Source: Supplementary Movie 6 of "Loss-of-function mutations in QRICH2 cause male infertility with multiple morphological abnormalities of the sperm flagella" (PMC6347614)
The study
The authors sequence QRICH2 in infertile men and use CRISPR-Cas9 to delete exons 1 and 2 of Qrich2 in C57BL/6J mice, then examine the sperm of the mice to ask what the gene does.

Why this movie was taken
It shows live sperm from the cauda epididymis and vas deferens of heterozygous (Ht) males, which carry one intact and one deleted copy of Qrich2. A separate movie shows wild-type sperm for comparison; this file has a single panel with Ht sperm only. Four Ht mice were studied. There is no fluorescent marker: the image is greyscale, with bright sperm on a dark background. For a related movie the paper states HTF medium, 10 min at 37°C, a chamber slide and a phase-contrast microscope; the same set-up is likely here but is not stated. No clock or scale bar is visible in the frames supplied, and frame interval and scale are not given. Fine saw-tooth edges in some frames look like video interlacing, not structure.

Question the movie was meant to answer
How do sperm from mice with one copy of Qrich2 move, if at all, and what do their tails look like?

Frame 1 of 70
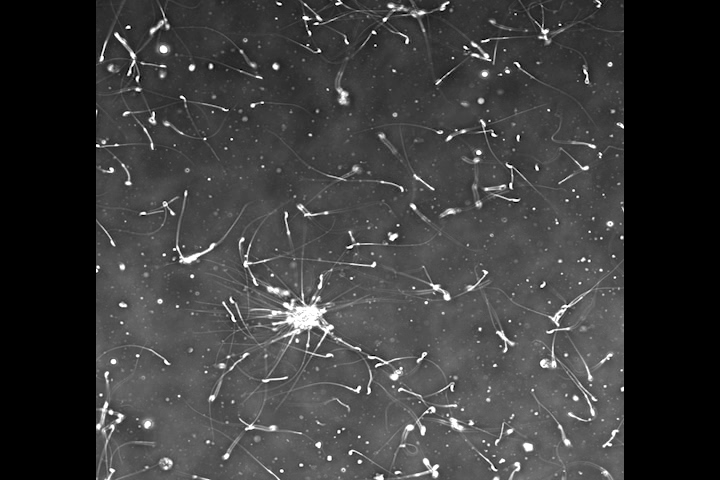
These are mature mouse sperm, each built to push a hooked head with a single long flagellum. Behind the head lies the midpiece, where mitochondria wrap the axoneme and outer dense fibres. Beyond it is the thinner principal piece, encased in the fibrous sheath, which anchors glycolytic and signalling proteins. Dynein motors slide the axonemal microtubules against one another using ATP, and the sliding becomes a travelling bend. The experiment asks whether one working copy of Qrich2 is enough to build this tail and make it beat. Half of these sperm should have inherited the deleted allele, but developing germ cells generally share gene products through cytoplasmic bridges, so the two genotypes may look alike, although sharing is not complete for every gene (PMC6032774).

Tail assembly looks largely successful here: many cells have a bright, thick midpiece tapering into a long, faint principal piece, with no widespread stumps or tight coils. A few flagella are sharply folded or looped, and some far ends cannot be traced. Many sperm have stuck together, most strikingly in a rosette with heads apparently packed at the centre and tails radiating outward, so the free flagella could still beat while the group stays put. Doubled outlines on some cells probably mean that they lie above or below the plane of focus; motility has to be judged from later frames.

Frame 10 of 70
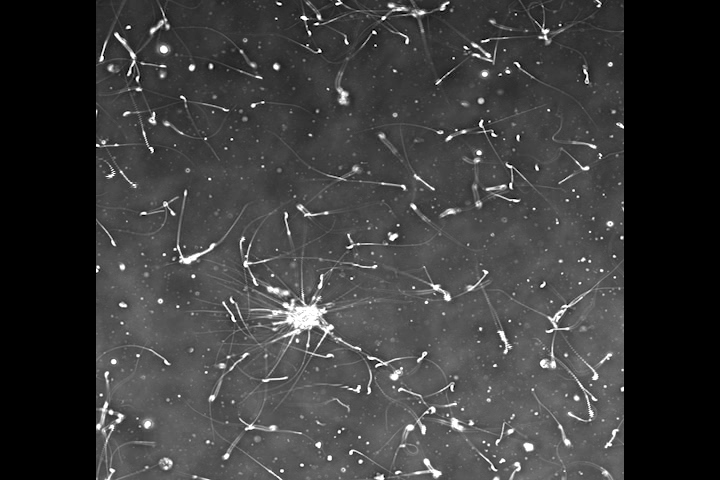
A minority of these heterozygous sperm are beating, so at least some of their axonemes can use ATP to generate bends. The clearest cell, near the edge of the field beyond the V-shaped pair, begins with a curved midpiece, then straightens over several frames and swings its head sideways by a head length or slightly more. A neighbouring sperm behind it flicks soon after. Nearby particles barely move, which argues against flow as the cause. Saw-tooth edges on several other heads and midpieces show that these cells are moving too, and one free sperm straightens its curved front end.

None of the cells I can follow clearly swims away. Many are stuck to neighbours or possibly the glass, so dynein force probably goes into wagging the front of the cell. The rosette holds its place while a few of its tails shiver. Most other sperm do not change; they may be quiescent, damaged or dead, and this alone cannot be blamed on Qrich2 dosage.

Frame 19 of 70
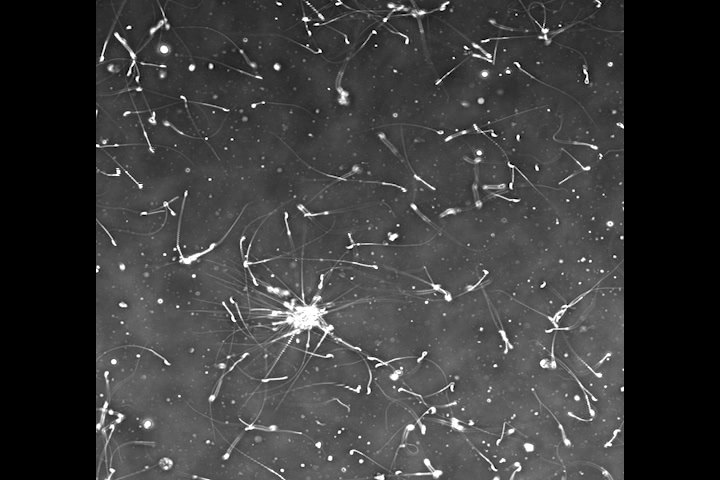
The same cells keep bending and recovering, so their axonemes probably still have ATP and can switch dynein activity on and off around the axoneme. The active sperm near the edge starts nearly straight, curves its midpiece again so that the head tips aside, then straightens. That return supports a repeating beat over a single twitch. Its neighbour's head also jerks about. Both cells end slightly further on: the junction between midpiece and principal piece of the first, and the head of the second, each shift by just under one head length, while loose particles move far less. That could be a little thrust, but it is still within the size of one head swing.

Past the rosette, a sperm lying against a neighbour's tip bows its flagellum while its head hardly shifts. One rosette tail and one arm of the V-shaped pair shiver, but neither group travels.

Some cells that were saw-toothed now look sharp, and others the reverse; this fits beating cells caught at a turning point or pausing, not permanent stopping. Most sperm remain still, and I see no clear forward swimming yet. Adhesion probably holds some beaters back, but a weak waveform is also possible.

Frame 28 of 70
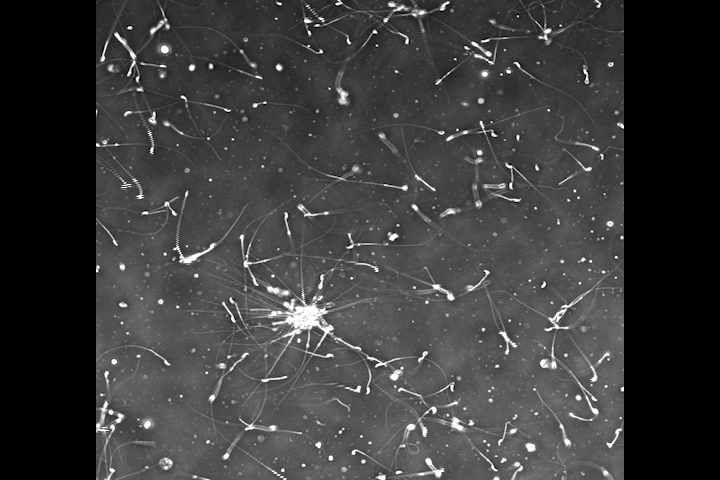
The beating now looks rhythmic, and the pair near the edge begins to gain ground, so alternating dynein activity is probably being turned into some thrust. The leading cell swings from nearly straight to strongly curved, straightens, and curves again. Through these swings its midpiece end shifts about one and a half head lengths, and the head of the cell behind advances about as far. Loose particles drift only about a fifth of a head length, so flow does not explain it. The midpiece end moves along with the head, so this is more than a head wagging on a fixed tail. The frames are probably spaced more widely in time from about frame 20, since particle drift and jitter per frame both jump, so quicker-looking beats need not be quicker.

A sperm just beyond the pair alternates between sharp and saw-toothed outlines. The free sperm beyond the rosette tips its front end to one side and recovers, while another near it goes from straight to hooked. In the open space past the rosette, two heads on what looks like one shaft open and close like scissors.

Rosette tails and one arm of the V-shaped pair still only quiver, probably because attachment limits them, and most sperm stay still. One intact Qrich2 copy is therefore compatible with repeated bending and perhaps slow progress.

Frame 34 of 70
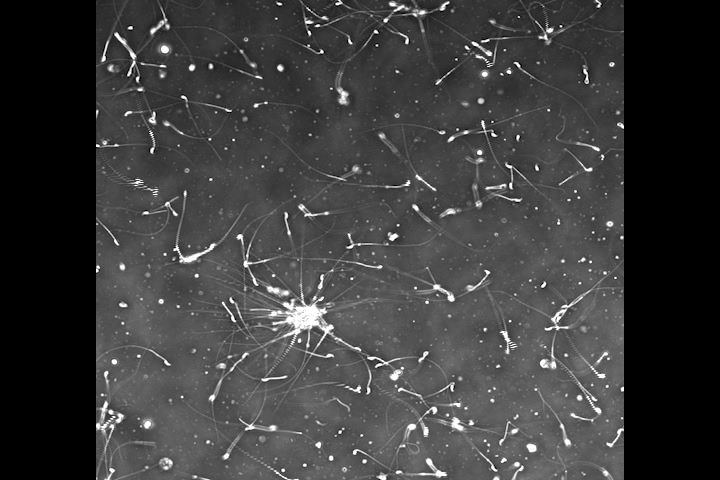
The beating pair near the edge keeps moving forward while its midpieces swing, so dynein force still turns the front of both cells and probably pushes them. The leading head first rocks near its old position, then sweeps about two head lengths to one side; the head behind it advances about one and a half. Both midpieces end turned the same way, and the heads and midpieces overlap. The cells move largely together, so they are probably touching or coupled through the fluid between them. A pivot on a held tail could explain part of this, but the cell behind has now shifted the same way in two successive intervals, much farther than the drifting particles.

Elsewhere, a second active sperm works its way through the small tangle at the lower corner, beating with its front half among the stuck cells. The free sperm beyond the rosette hooks its front end to the opposite side from before and straightens. One rosette tail vibrates along much of its visible length, showing that clumped cells can keep active flagella while the rosette stays put. Most other sperm remain still.

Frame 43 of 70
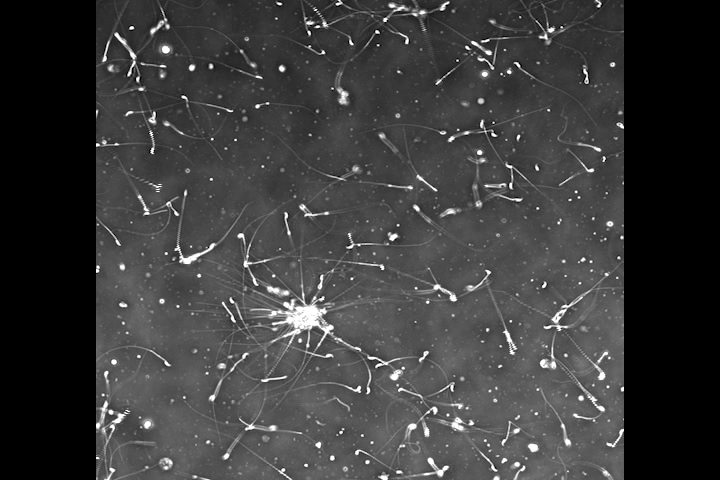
The two beating sperm near the edge now bend independently, so each axoneme is probably setting its own dynein rhythm. Both fronts first tip toward the small cluster beside them. One keeps going until its head lies against that cluster, while the other swings back the opposite way and moves alongside it, splaying the pair into a fork. Their visible tails cross or converge behind, so they may still touch there, but the fronts are not joined. Both heads travel nearly three head lengths. The first cell's midpiece end has also shifted since its earlier beats, so swinging on a fixed tail is not enough to explain the travel; forward push probably adds to it. Loose particles drift only about a fifth of a head length.

The sperm in the lower-corner tangle pushes its head out past the bent cell that bordered the tangle, advancing about two head lengths. Elsewhere, the free sperm beyond the rosette ends with its front tipped in a smooth arc, and the rosette tail that was vibrating is now sharp, a pause or turning point. The rosette has not moved and most other cells stay still, but two groups of sperm now show slow progress.

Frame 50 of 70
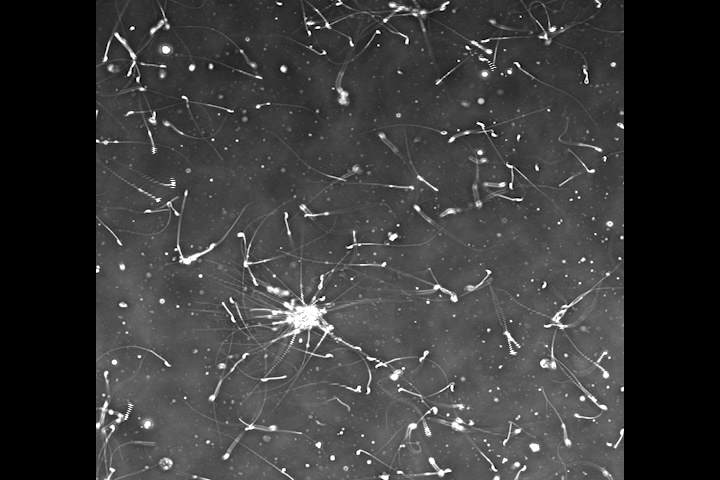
The pair near the edge keeps gaining ground, so their axonemes are probably turning some of the beat into thrust. Both heads shift by about two head lengths overall, with quicker early steps followed by side-to-side rocking and another small step. The cell whose head had lain against the small cluster comes off it and bends to point the same way as its partner, with both flagella trailing behind. Most of that cell's change is a sideways swing off the cluster, whereas its partner really moves forward. Loose particles drift only about a tenth of a head length, so current cannot explain the advance, although contact may slow it.

The sperm leaving the lower-corner tangle swings its head from shallow to steep and back while its midpiece comes clear of the stuck cells. It moves less than a head length in total, as if the tail were still rubbing through the tangle.

Elsewhere, different rosette tails and one arm of the V-shaped pair vibrate on and off without moving their groups, and a wagging sperm above the rosette passes through a sharp pause. Most sperm remain still, so forward progress is slow and confined to a few cells.

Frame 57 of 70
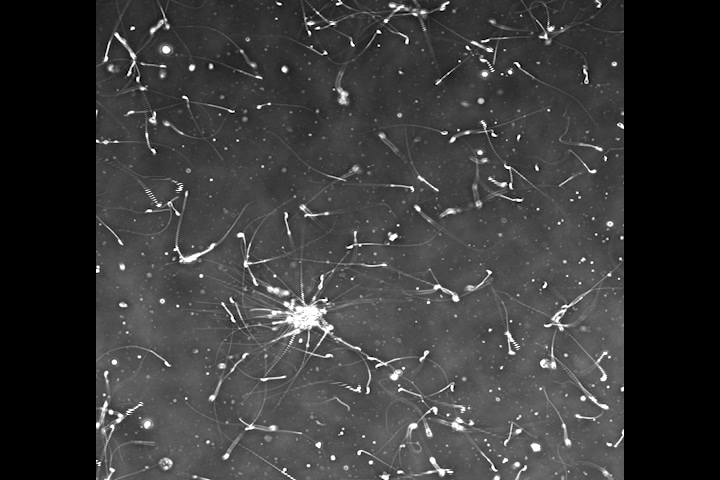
The pair near the edge keeps beating and creeps forward, so part of its dynein work still becomes thrust while much goes into wagging the front of each cell. The sperm now in front begins nearly straight, bends its front sharply so that the head dips toward the small cluster, recovers, then hooks again, one full bend-and-return plus the start of another. Its head ends about one head length further on. Its partner rocks with its head close to the cluster, which may be blocking it, yet its midpiece end still moves up by nearly a head length. The advance is therefore shared, but small.

The sperm at the lower corner swings its head and advances about one and a half head lengths. Its midpiece is now almost clear of the clump, so it is leaving the stuck cells and is not tethered by its head. In the loose cluster beyond the rosette another cell goes from straight to bent. One V-pair arm and separate rosette tails start and stop vibrating, while both groups stay put. Most other sperm remain still, so progress is slow and limited to a few beaters.

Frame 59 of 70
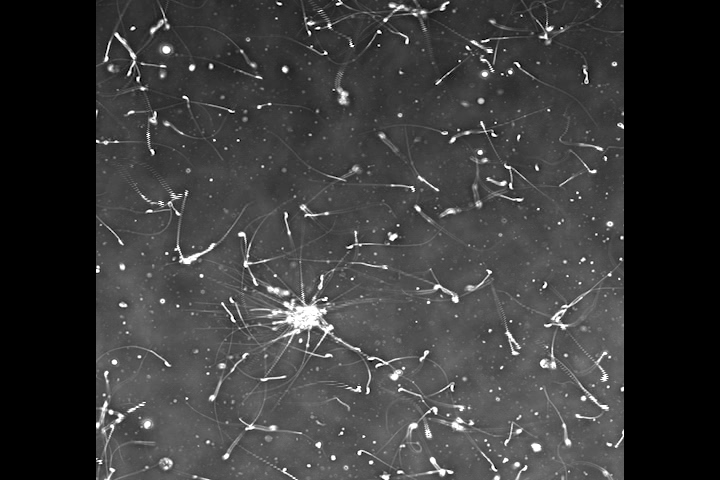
The leading sperm of the pair near the edge relaxes the hook in its front end, so dynein activity has probably shifted to the opposing side of its axoneme. Its flagellum goes from an arch with a sharply down-turned head, through a tighter curve, to a nearly straight diagonal, while its partner goes from almost straight to bowed. The opposite shape changes support independent rhythms. Both heads now lie against the small cluster and the tip of the neighbouring V-pair arm, having gained less than about a head length, so contact probably blocks or traps them. That arm's tip starts to shake as the head arrives; it could be jostled, though the arm was already vibrating.

A rosette tail that was vibrating turns sharp, while two sperm at the far side of the field, and others near the top, start to blur with movement. Activity thus comes and goes cell by cell, with most sperm still and no clear free swimming.

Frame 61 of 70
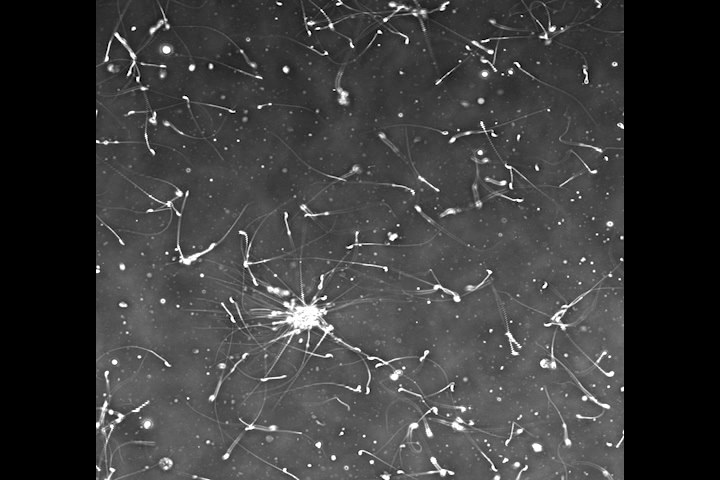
Several beating flagella look sharp at the end of this interval, but unconnected cells sharpen in the same frame, so this probably owes more to how the video samples movement than to a shared pause of their dyneins. The pair near the edge goes from blurred and bowed, to blurred and straighter, to sharp and nearly straight, with one head against the small cluster and the other just short of the V-pair arm tip. Its cells gain about half a head length, as expected if contact is slowing them. The arm already looks still while the pair is still moving, so jostling by their heads is a less likely cause of its earlier shaking; its own flagellum may have paused.

One rosette tail blurs, sharpens and blurs again in consecutive frames, and a second vibrates hardest just as the first sharpens, so their rhythms need not be locked together. The sperm at the lower corner moves on about half a head length, its thin tail now visible trailing back to the clump it left. A sperm at the far side finishes a small sideways head swing, and two others, one beside the rosette, begin to wag. The rosette stays put and most cells remain still.

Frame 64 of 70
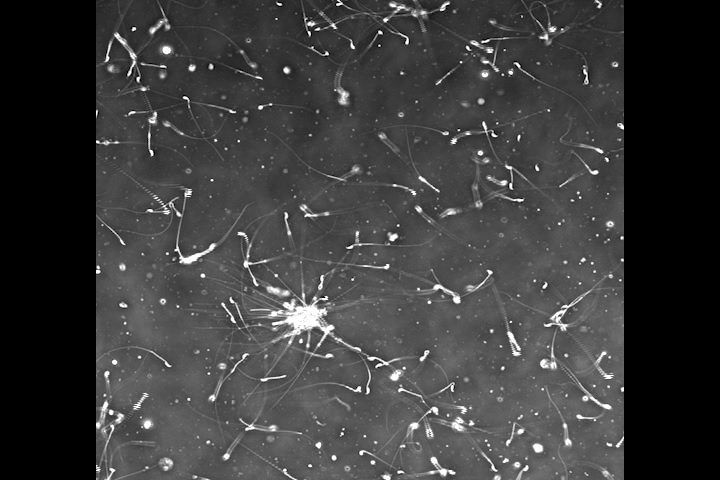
The pair near the edge keeps beating, so its dyneins are not running out of ATP. Both flagella go from sharp to blurred along much of their visible length and stay that way. The front cell slides about one head length further until its head overlaps the tip of the V-pair arm, and its partner's midpiece end follows by a little less, so contact slows the cells but does not yet hold them. That arm shakes as the head arrives, first along its length, then mainly at its tip where the head presses. This revives jostling, which my last note made less likely, although the arm's own beat may also contribute.

The free sperm beyond the rosette swings its front end from one side through straight toward the other, its head hardly advancing. Such alternation fits bends in both directions, though a rolling head could look similar. Two lower rosette tails vibrate and then sharpen. The sperm that left the lower-corner clump wags its head widely, shallow to steep, with its tail trailing back, and makes little headway here. Beating thus persists in individual cells, but most sperm remain still and only these few creep forward.

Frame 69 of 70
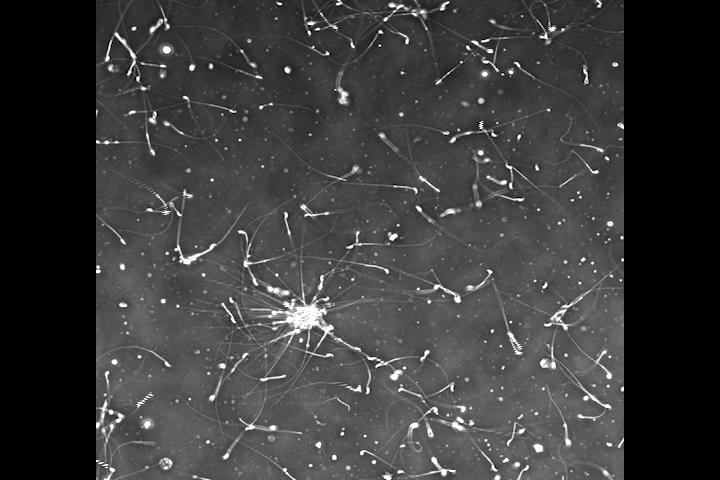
The axonemes that were active keep cycling, so the beating cells show no sign of running out of ATP. The sperm that left the lower-corner clump swings its head from steep to shallow, back, and out again, roughly one full beat, while creeping less than a head length. The pair near the edge looks sharp for a moment, as does the V-pair arm tip, then both blur again. Several unconnected cells sharpen in the same frames, as focus slips and the video samples motion unevenly, so this shared timing is weak evidence for jostling. The strong shaking of the tip while the head lies across it remains better evidence. The pair gains almost no ground, so the arm now probably blocks it.

The free sperm beyond the rosette straightens and then hooks its front end to the opposite side, and a lower rosette tail begins to vibrate. Many normally still cells and some particles jitter together for one frame just as focus is restored, so this is a jolt from refocusing and not beating.

Heterozygous sperm here can thus have long tails, bend repeatedly and in a few cases move slowly forward, but most stay still and no cell swims fast. Whether reduced Qrich2 dosage contributes needs the wild-type comparison.

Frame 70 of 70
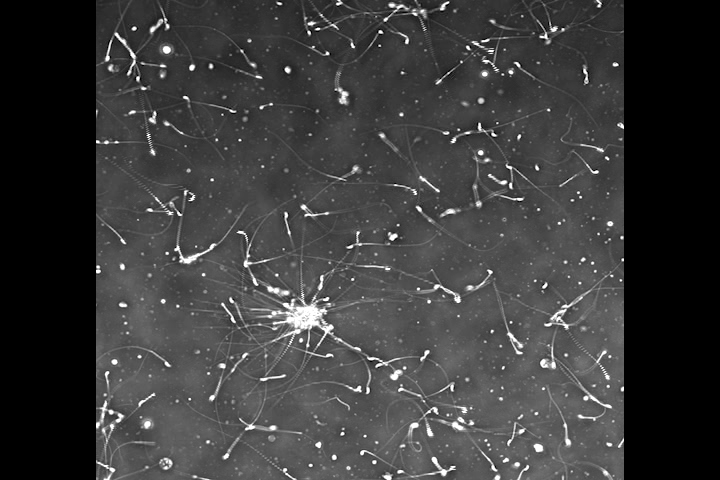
The active axonemes change speed from one frame to the next, some quickening while others slow, so dynein switching is probably still set within each cell. In the space between the rosette and the far-side cluster, a blurred flagellum turns sharp and shows two heads splayed from one apparent shaft, probably two sperm stuck along their tails. Beside it, a sperm in that cluster does the reverse, with its flagellum blurring along much of its visible length. The sperm that left the lower-corner clump also turns sharp, showing head and midpiece out in open medium and a thin tail trailing behind. A sperm in the upper corner above the V-shaped pair starts to shake. Particles stay sharp, so this is cell movement, not another jolt.

The front cell of the pair near the edge now hooks its head past the tip of the V-pair arm, which still shakes, with only a slight shift in position. The rosette holds its place while some tails vibrate. One frame cannot show a full beat or swimming, so the overall reading stands: repeated bending, with slow progress in a few cells and none in most.

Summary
Each sperm uses ATP to drive dynein sliding on axonemal microtubules, which bends the flagellum and wags the hooked head. From frame 1, most heterozygous cells show a thick midpiece and a long, thin principal piece. Many have clumped, most obviously in a rosette with heads apparently inward and tails outward. A minority beat, and cycles of bending and recovery are evident by frames 19–28. Rosette and V-pair flagella vibrate intermittently while their groups stay put.

A few sperm also move slowly forward. In the pair near the edge, one head advances about nine head lengths between frames 1 and 61 and overtakes its partner. The partner's midpiece end moves about five, so the flagellum itself travels and this is not only a head swinging on a held tail. The front cell reaches the V-pair arm by frame 64 and is then largely blocked, still beating. A second sperm works out of the lower-corner tangle from about frame 28 and moves about seven head lengths by frame 70, its tail trailing behind. A slow current carries loose particles about one head length over the whole clip, much less than these cells. Real time is unknown and frame spacing is uneven: particle drift and jitter per frame rise together after about frame 20, so speeds cannot be given.

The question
The movie answers this largely. Sperm from males with one intact copy can beat (frames 1–70), and a few creep forward (the pair, frames 1–64; the lower-corner sperm, frames 28–70), but most stay still or drift passively, and none swims fast. In the wild-type movie of the same format, far more cells beat and several cross the field: 24 of 69 bright spots in frame 1 had left their place by frame 50, against 3 of 57 here. This is one field of each genotype with uneven frame timing, so it is not a motility rate, but it agrees with the authors' description of reduced motility in Ht mice and with later work from them (PMC11006759).

Most traceable tails are long, with a distinct midpiece and principal piece (frame 1), unlike the very few, mostly short-tailed cells in the knockout movie. Some are sharply bent, folded or looped, and faint far ends cannot all be followed. One intact copy therefore permits tail formation and beating, while motility appears reduced. Whether tail structure is fully normal needs ultrastructure.

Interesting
1. The rosette sperm seem bound by their heads while several tails keep vibrating (frames 33–35, 50, 63, 69). Sticky head surfaces, or epididymal material, could cause this; head-to-head agglutination is reported in many mammals (PMC7463926). The centre is too bright to resolve single heads. Wild-type sperm also form clumps, so clumping alone need not reflect Qrich2. Compare clumping across genotypes after gentle washing, with surface-protein labelling.

2. The free sperm beyond the rosette tips its front end first to one side and then the other (frames 27 and 31, 61 and 65, 69) yet gains only about two head lengths in the whole clip, little more than drift. Bends to both sides with little thrust suggest a weak or held tail. Alternatively the cell may roll, which reverses the apparent direction of the hooked head (mouse sperm show both head orientations, PMC4354980). High-speed imaging of untethered cells would separate these.

3. Active and still sperm lie side by side with similar visible tails (frames 28–70). The still cells could be dead, low in ATP, adherent or structurally defective. In other work on heterozygous Qrich2 mice, the faster swim-up fraction had higher Qrich2 expression, more tubulin glutamylation and higher mitochondrial membrane potential (PMC11006759), so the amount of gene product per cell may matter. Haploid genotype could add to this if sharing between spermatids is incomplete. Combine motility tracking with viability dye, single-sperm genotyping and electron microscopy.

